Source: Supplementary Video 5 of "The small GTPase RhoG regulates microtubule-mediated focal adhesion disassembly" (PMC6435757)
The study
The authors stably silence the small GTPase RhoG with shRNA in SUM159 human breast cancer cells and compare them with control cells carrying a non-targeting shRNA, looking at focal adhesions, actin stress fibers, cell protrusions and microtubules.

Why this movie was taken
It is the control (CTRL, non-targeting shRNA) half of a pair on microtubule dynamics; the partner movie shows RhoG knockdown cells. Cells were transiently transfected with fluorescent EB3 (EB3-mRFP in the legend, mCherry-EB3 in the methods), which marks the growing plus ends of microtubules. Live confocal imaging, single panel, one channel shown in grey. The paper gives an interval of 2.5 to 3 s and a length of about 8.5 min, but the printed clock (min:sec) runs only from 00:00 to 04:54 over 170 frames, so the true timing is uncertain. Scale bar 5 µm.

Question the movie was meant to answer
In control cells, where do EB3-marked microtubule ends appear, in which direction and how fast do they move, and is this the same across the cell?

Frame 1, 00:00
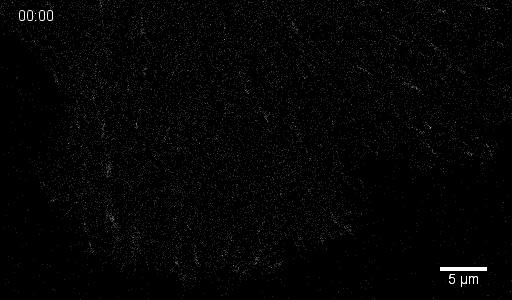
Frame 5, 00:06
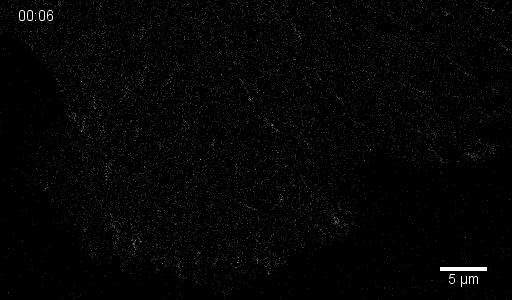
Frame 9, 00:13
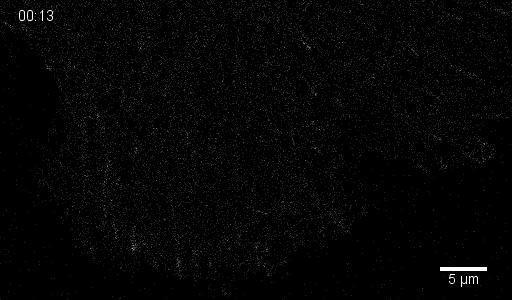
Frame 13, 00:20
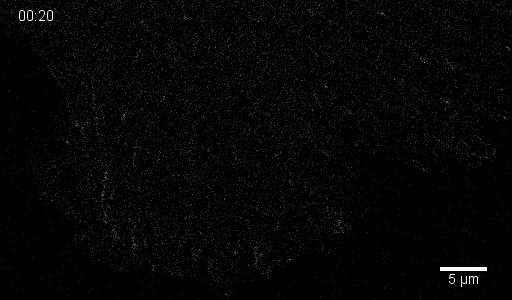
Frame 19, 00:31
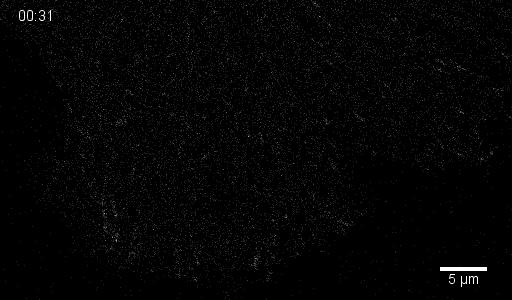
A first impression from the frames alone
Microtubule ends use the same few marginal sites, about 2 µm apart, for minutes, and the sites have different lifetimes. Seen: short perpendicular EB3 streaks return at nearly the same places along the front. A near-flank pair about 2.2 µm apart recurs at 01:09-01:20, 01:55-02:14 and, for one member, again around 02:23, 02:38 and 04:28. A mid-front site is filled repeatedly from 00:00 to about 01:56, then is no longer clear, and by 03:46 streaks stand at shifted positions. The near-flank edge advances about 2 µm, but the persistent site does not clearly travel with it. Inference: the sites are fixed to the substrate, as focal adhesions would be, rather than being random places where ends meet the edge. Loss of the mid-front site could then be adhesion turnover. In other cells adhesions capture or stall microtubule ends; no adhesion is labelled here.

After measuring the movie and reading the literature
Growing microtubule ends crowd into a few marginal spots
In one control breast cancer cell, growing microtubule ends kept filling a few narrow spots just inside the cell edge for minutes, most likely because microtubules are known to grow repeatedly into focal adhesions, although no adhesion was labelled in this movie.

No adhesion is labelled, so the cause cannot be tested here, and the one positional test available, whether sites stay fixed to the substrate, failed at 2 of 4 sites. What can be seen is as follows.

In this one control cell, growing microtubule ends collect in narrow wedges just inside the lobe front, separated by dark gaps. Sites chosen from the first third alone still stand out in the second third (9 of 14, p=0.004) and weakly in the last (6 of 14, p=0.049; 0.055 in the edge frame). Two neighbouring sites 2.1 µm apart are almost never empty, with longest gaps of 2 and 4 frames, so the listed returns are noisy glimpses of continuous filling. Three mid-front sites fade and one, at x=292, strengthens; the reader's differing lifetimes are right. Spacing near 2 µm holds for 6 of 9 intervals only.

Ends keep moving through the sites. Slope fits give about 1 px per frame inside and 2 upstream when pooled, but one of six sites is not slower and two of seven upstream tracks are not faster.

The patches resemble paxillin adhesions of two control movies in size, but both were segmented with the same area cut-off, and the paper's average adhesion is smaller. Segmented EB3 patches also lie farther apart than adhesions. The hot zone at x=114 advanced with its edge, and that at x=134 slid too; adhesions may lengthen or be replaced ahead, but this is inference. Interior positions also recur, at half the contrast, so standing tracks contribute or compete. A static EB3 component is not excluded.

The knockdown movie has no lasting front sites (15 early sites, p=0.31 and 0.48) although its interior passes early. Knockdown cells have abundant long-lived adhesions, so this would need lost capture; with one retracting, dimming cell it supports no claim about RhoG.

The paper plots slow, perpendicular peripheral growth in controls and invokes adhesion capture, without showing sites. Repeated growth to the same adhesion with pausing is already stated in PMC5031805, and slow EB3 growth at the margin through KANK1-talin in PMC4995097. I keep adhesion targeting at about 70%: the observation is real, the explanation plausible and ordinary. Only the near-continuous filling of two sites remains slightly unusual, and EB3 with paxillin in several control and knockdown cells would decide it.

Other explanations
1. Standing microtubule bundles or actin cables whose ends lie at the front, no adhesion needed: about 15%. For: interior positions also recur and pass the held-out test. Against: half the contrast, and at x=134 bright voxels rise from 3 per thousand upstream to 87 inside. At x=114 that rise is only 24 to 69, so the objection is weaker there.
2. Non-comet EB3 held at the site, autofluorescence or bleed-through as the main cause: about 10%. For: the pair is never empty and brightens abruptly. Against: outward motion is measurable inside; only EB3 transfection is stated. Slope fitting removes steady signal, so a static component is not excluded.
3. Focus geometry as ends descend to the ventral plane: about 5% alone; may add to brightening, but no-site boxes at the same distance stay dark.
4. Camera pattern, noise or chance arrivals: excluded by held-out and shift tests and by dark no-site boxes.

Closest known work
Nearest: PMC5031805 (passages opened): states, citing earlier work, that individual microtubules grow multiple times towards the same or different adhesion, guided along stress fibres, and there often pause and shorten; shows GFP-EB1 pausing at adhesion patches in HeLa. Same: repeated visits and slowing at discrete marginal sites. Differs: labelled adhesion component, other cells. Left as new: only near-continuous occupancy of 2 neighbouring sites in one SUM159 cell, not found in the passages read.
PMC4995097 (passages opened): EB3-mRFP growth almost 2.5 times slower at the HeLa margin, 60-80 degrees to the edge, needing KANK1-talin. Same slowing; no site recurrence in the passages read.
PMC11217342 (passages opened): counts EB3 comets reaching individual adhesions; more after OptoKANK activation.
PMC5476826 (passages opened): EB1 ends guided along actin to zyxin adhesions, needing ACF7.

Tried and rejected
Strict substrate fixity: rejected at 2 of 4 sites. Whole-field drift as the cause: unlikely, since 345 does not slide and 237 slides less, but interior microtubules give no fixed reference. Substrate against moving frame by lateral correlation: uninformative (0.54 and 0.56 at lag 4). Regular 2 µm spacing along the front: rejected, 3 of 9 intervals are 3.8-5.2 µm. Size match as independent proof of adhesions: rejected, shared area cut-off. Front-only recurrence: rejected, interior recurs too. Knockdown comparison as evidence for RhoG: rejected, 1 cell against 1, retracting and dimming. First speed estimate by correlation: too noisy, replaced by slope fit.

